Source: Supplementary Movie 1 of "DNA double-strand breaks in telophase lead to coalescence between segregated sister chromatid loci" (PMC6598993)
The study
The authors arrest Saccharomyces cerevisiae in telophase with the temperature-sensitive cdc15-2 allele (37 °C), make DNA breaks, usually with the drug phleomycin (10 µg/mL), and follow the checkpoint, tagged chromosome loci, bulk chromatin and the spindle.

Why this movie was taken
It is one of three short films of individual cells followed for the telomere of the right arm of chromosome XII. The strain should be FM588, filmed after about 1 h in phleomycin; the movie's own caption does not name the drug. Green is TetR-YFP bound to a tetO array beside the telomere, so each sister copy can appear as a spot; unbound TetR-YFP gives a fainter nucleoplasmic glow. The grey-white cell outlines are probably bright field (not stated). Single panel, single focal plane, wide-field. Stated timing is 2 s per frame for 2 min, but the file holds more frames than that implies. No clock or scale bar is visible in the frames supplied.

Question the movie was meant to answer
How do the tagged sister telomeres move in a telophase-arrested cell, and does the distance between them change over time?

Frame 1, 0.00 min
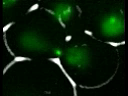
The central cell is a budding yeast held in telophase: mother and bud have each received chromatin but have not divided. Cdc15 is a kinase of the mitotic exit network, and without it Cdk activity normally stays high, the spindle stays long, and cytokinesis does not follow. TetR-YFP marks the end of the right arm of chromosome XII. That arm carries the ribosomal DNA array, and its telomere is the last part to separate in unperturbed yeast, leaving two close spots near the neck that later recoil to their nuclei, not always in step [PMC12090705]. The film asks how the sister telomeres move once pulled apart, probably about an hour into phleomycin-induced breakage, and whether the distance between them changes.

Here the unbound TetR-YFP fills two separate nuclear masses, one in each cell body, as expected after anaphase. The bound reporter forms one bright, slightly elongated focus near the neck, between the masses, with faint nucleoplasm reaching toward it from one side. A tagged telomere therefore lies in the region bridging the nuclei, probably within a narrow nuclear extension. A faint, diffuse brightening on the neck-facing side of the nearer nucleus could be the other sister lying out of focus; otherwise the bright focus could hold both, too close to resolve. One frame cannot decide this, nor tell a telomere that has come back from one that was always late to leave.

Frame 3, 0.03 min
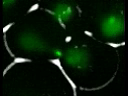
The telomere stays in the bridging region over this step of about two seconds. Its bright TetR-YFP focus keeps its place beside the neck once a small drift shared with the cell outlines is allowed for. It remains single and slightly elongated along the mother-bud axis, so there is no visible splitting, and the diffuse brightening in the nearer nucleus has not moved either. Free chromatin jiggles on this timescale in other yeast work, so the small displacement may mean the locus is confined by a narrow nuclear extension or held by stretched chromatin, but one step is too short to tell.

The faint nucleoplasmic glow from the more distant nuclear mass still reaches toward the focus and is essentially unchanged, so it neither strengthens nor weakens the case that the telomere lies in an extension of that nucleus. The spot in the neighbouring cell shifts and blurs a little, which could be its own movement or a slight focal change.

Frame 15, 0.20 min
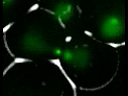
The second sister telomere now comes clearly into view, and it moves toward the first. A TetR-YFP focus gathers at the spot in the nearer nuclear mass where a diffuse brightening had been, vague at first and then brighter. By the end it sits at the neck-facing edge of that nucleus, while the original focus stays sharp beside the neck, making only a brief excursion away and back. Because the new focus arises inside the nucleus rather than by splitting, the earlier bright spot was most likely one sister, with the other out of focus.

The gap between them shrinks by roughly a third in about six seconds, fastest in the last step. The nearer nucleus seems to reach toward the neck, but this is mainly the telomere itself: the bulk of that nucleus does not advance. The far mass shifts slightly neckward. The approach is therefore led by one telomere leaving its own nucleus, not by both nuclei returning together, which suits local chromatin motion or a pull on this chromosome end better than a force on whole nuclei. Axial movement could explain part of the brightening. The sisters remain separate, and this may be only a transient approach.

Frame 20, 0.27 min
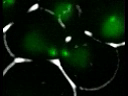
The sisters' approach pauses and partly reverses, so the narrowing seen earlier was, so far, a short fluctuation. The gap widens by roughly a fifth, mostly in one step midway. In the last step both telomeres shift together toward the more distant nuclear mass while keeping nearly the same spacing, and the cell outlines stay put, so this is movement inside the cell.

The second sister sharpens into a compact TetR-YFP focus at the neck, ahead of its bulk nucleus, which barely follows. This supports a telomere on trailing chromatin, probably within a thin nuclear extension that moves more freely than the bulk nucleus. The joint shift could reflect a link between the sisters, such as a remaining chromatin or nuclear bridge, or a shared push from spindle or nuclear movement; one step cannot separate these. A neighbouring cell's spot also sharpens, so a focal change may contribute to the second sister's brightening. The sisters remain resolved.

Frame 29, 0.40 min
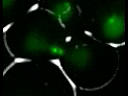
The sister telomeres now approach again and almost meet, their projected separation falling by about half. The gap narrows gradually, then closes most sharply in the last step, leaving two touching but still distinguishable TetR-YFP foci. The second sister does most of the travelling: it moves through the neck and, by the end, has just entered the cell body that holds the first, which shifts only a little the other way.

The two bulk nuclei barely move, so this approach too is led by the telomeres or the narrow extension holding them. The second sister moves away from its own nucleus, the opposite of what recoil of its stretched chromatin should produce. A remaining link between the sisters, or movement of a shared nuclear bridge, is therefore plausible but not shown. The earlier reversal was only a pause. Closeness in one focal plane could still hide axial separation, and it does not demonstrate pairing or repair.

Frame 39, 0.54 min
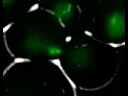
The sister telomeres stay together for the whole of this roughly eight-second interval, so their approach was more than a momentary crossing. The two TetR-YFP foci remain touching but usually resolvable, with little net change in spacing, while the line joining them tilts back and forth. As a pair they shift toward the more distant nucleus, mostly in one step midway, while the cell outlines stay fixed. Both now appear just on that nucleus's side of the neck, joined to its glow, whereas a dark gap separates them from the second sister's own nucleus.

Such joint travel suggests that both telomeres occupy the same narrow nuclear extension or remain physically linked. The small tilts are probably local chromatin motion, and the neighbouring cell's locus also jiggles. If the second sister is still attached to its own nucleus, its chromatin must span the neck in a strand too thin or too dim to show here. Proximity alone does not show that the sisters have paired.

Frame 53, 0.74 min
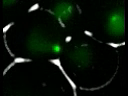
The two sister telomeres coalesce into what can no longer be resolved as two. Over about twelve seconds the TetR-YFP pair shortens and its axis tilts, with most of the closing in the first few seconds. An elongated focus then persists briefly before becoming one compact, round spot. That spot is brighter than either focus was, as expected if the signals overlap; a sister simply leaving focus would probably have left a dimmer one. Overlap along the optical axis remains possible, because the pair was rotating as it closed.

The merged focus sits at the neck-facing tip of a tapering glow from the more distant nucleus, while a dark gap still separates it from the other nucleus. This strengthens the case for a shared narrow nuclear extension. Segregation of this chromosome end is therefore at least locally reversible in the Cdc15 block. Such proximity could give broken DNA access to its sister as a repair template, but neither breakage at this locus nor physical pairing is shown.

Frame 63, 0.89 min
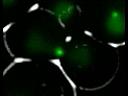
The sister telomeres remain together for about nine more seconds, so their coalescence outlasts the approach that produced it. They briefly lengthen into an oval along the mother-bud axis near the end, then round up again, slightly broader and dimmer than before. This is probably two closely apposed sisters shifting within the resolution limit, although a small focal change could contribute; they do not separate.

The merged TetR-YFP focus also moves back toward the neck, mostly in a quick shift early on, and then nearly stops. The tapering glow from the more distant nucleus swings with it and grows fainter, while the bulk nucleus hardly follows, which supports telomeres carried in a flexible nuclear extension. The dark gap to the other nucleus narrows, so the earlier shift away from it was not a lasting retreat. The neighbouring cell's telomere moves a comparable distance within its own nucleus, so ordinary chromatin motion could account for much of this displacement. Sustained proximity is therefore clearer than any directed pull.

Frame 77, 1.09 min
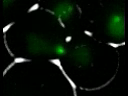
The sister telomeres stay together for another twelve seconds, making at least twenty seconds without a resolvable separation, and they hold their place beside the neck with only a slight sideways shift. Midway, their joint TetR-YFP focus broadens and dims for a few seconds, then abruptly becomes compact again. The neighbouring cell's telomere stays fairly sharp at the broadest point, so the pair probably moved out of the focal plane and back together. Sisters parting slightly below the resolution limit could also contribute. At the end the focus is again a little broad and faintly oval along the mother-bud axis, but the lone sister was at least as oval in that direction before the two met, so this shape is no sign of separation.

The more distant nucleus again tapers visibly to the telomeres, so the extension's earlier fading was not a lasting loss. A dark gap still separates them from the other nucleus. Their persistence together during such motion suits confinement in a shared extension or a physical link, but shows neither.

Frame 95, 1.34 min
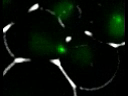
The sister telomeres remain together for another fifteen seconds, extending their unresolved association to roughly thirty-five seconds. Their joint TetR-YFP focus tightens over the first several seconds until it is about as narrow as the lone sister was at the start, and it then stays compact. Its slight oval shape is no stronger than that of the lone sister, so the two loci must overlap to well below the resolution limit in projection. The focus still gives more light than that single sister did, although the nuclear glow has roughly halved through bleaching, which fits both sisters being present. The neighbouring cell's telomere blurs while this pair stays sharp, so its compaction is unlikely to be a shared focal change.

The pair hardly leaves the neck, drifting only slightly, while the edge of the more distant nucleus creeps neckward. The chromatin between them therefore shows no sign of pulling the telomeres back into that nucleus. A gap to the other nucleus persists. This favours stable local confinement, but a physical link or repair remains unproven.

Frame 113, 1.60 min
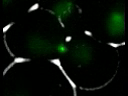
The sister telomeres stay together beside the neck for another fifteen seconds, bringing their unresolved association to about fifty seconds. Their joint TetR-YFP focus makes only small shifts and stays compact, as narrow and slightly oval as a single sister, with no separation. The neighbouring cell's telomere meanwhile wanders about three times further across one end of its nucleus and back, then blurs as it probably leaves the focal plane. Chromatin there is clearly mobile on this timescale, so the pair's stillness suggests tighter confinement, as expected in a narrow nuclear extension or on chromatin held taut across the neck. One neighbouring locus is a limited comparison.

The more distant nucleus eases very slightly back from the neck, yet the telomeres do not follow it, and a faint glow still reaches toward them. The other nucleus shows no clear movement, and the dark gap in front of it persists. The small movements of the nuclei therefore remain poorly coupled to the telomeres, and the frames still cannot distinguish shared confinement from a physical link.

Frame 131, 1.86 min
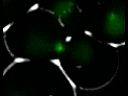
The sister telomeres remain together for another fifteen seconds, taking their unresolved association past a minute, but they are less still than in the last interval. Their joint TetR-YFP focus shifts by about half of its width toward the more distant nucleus, with a quick first step, a partial rebound and then a slow drift. This irregular path looks more like constrained chromatin motion than a steady pull, although weak recoil of stretched chromatin could add to it.

From midway the focus also broadens and dims without splitting. The pair has probably moved axially or loosened slightly below the resolution limit; bleaching could dim the signal but would not widen it. The neighbouring cell's telomere sharpens over the same period, so a simple loss of focus across the field is unlikely.

The faint nuclear extension still reaches the telomeres, while the gap to the other nucleus widens slightly as that nucleus eases away. The telomeres' displacement tempers the earlier impression of tight confinement, yet they still travel as one.

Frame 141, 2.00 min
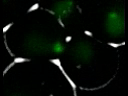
The sister telomeres remain together for another eight seconds, taking their unresolved association to about seventy-five seconds. They continue the slow drift toward the more distant nucleus at much the same pace, by about a quarter of the width of their TetR-YFP focus, and stay close to the neck. The faint nuclear extension still joins them to that nucleus, and the gap to the other nucleus persists.

The focus tightens briefly midway, then broadens and dims for the last few seconds without splitting. The neighbouring cell's telomere is sharpening as this broadening begins, so the pair has probably moved axially or loosened below the resolution limit. By the end both are diffuse, however, and a small shared focal change could add to it.

Repeated loosening and tightening without lasting separation suggests sisters that jiggle within a common confined space or are loosely linked. The approach has so far been stable in this cell, but one cell in one focal plane cannot show that breakage caused it or that the sisters have physically paired.

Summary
A Cdc15 block holds this budding yeast in telophase: mother and bud each keep a nucleus, but division does not finish. TetR-YFP marks the right telomere of chromosome XII, the last part of that arm to separate in unperturbed cells [PMC12090705]. At 0.00 min one bright telomere focus lies near the neck, and a faint patch in the nearer nucleus already marks where the second will sharpen. By 0.20 min that second focus stands at the neck-facing edge of its nucleus, so the first was probably one sister. The sisters approach and back off slightly by 0.27 min; by 0.40 min the second has passed through the neck and nearly touches the first. They travel together until they merge into one brighter focus by 0.74 min. That focus stays beside the neck, broadening and tightening but never visibly splitting, until 2.00 min. Throughout, a faint extension from the more distant nucleus reaches toward it, while the two bulk nuclei stay well apart. Regression is therefore local, carried by chromatin near the neck. A shared nuclear extension or a link between the sisters could hold them together, but neither was visualised.

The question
In this cell the sister telomeres move irregularly, and the distance between them changes: it fluctuates, shrinks, and becomes unresolvable for the last seventy-five seconds or so. The movie answers the descriptive question clearly in projection. The frame at 0.27 min shows two separate foci, 0.74 min one compact bright focus, and 1.34 and 2.00 min its persistence; the earlier approach is visible at 0.20 and 0.40 min. It answers only partly in three dimensions, because a single plane hides axial separation and the timing is uncertain. Stability is a property of this cell: in a companion film of the same telomere, the sisters merge for only about ten seconds and then visibly part. The movie does not show that phleomycin caused the approach, that this locus broke, or that the sisters paired or repaired. A mock-treated companion film shows segregated histone masses well apart, but it does not tag this telomere.

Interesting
1. The telomeres coalesce while the bulk nuclei stay about equally far apart, their separation varying by less than a tenth. Local chromatin forces or a remaining sister link may act without wholesale nuclear return. I am moderately confident of the uncoupling, but not of its cause. Imaging spindle, histone and telomere together in 3D, then perturbing spindle motors or condensin, would test it.

2. The second sister moves away from its own nucleus through the neck, and the merged pair appears joined to the other one. This opposes the recoil toward its own nucleus that normally ends the segregation of this arm [PMC12090705]. The nuclei may share a thin bridge, or this telomere may have crossed on stretched chromatin. I am fairly confident of the crossing, less of its route, since a dim strand could be missed. A nuclear-envelope marker and photobleaching of TetR-YFP across the neck would test continuity.

3. The merged focus tightens to the width of a single sister and loosens again without parting, sometimes while a neighbouring cell's telomere wanders further. This could mean confinement or reversible linkage. Confidence is low, because focus also varies. Fast 3D tracking with and without phleomycin, and after cohesin or Rad52 depletion, would help separate these.

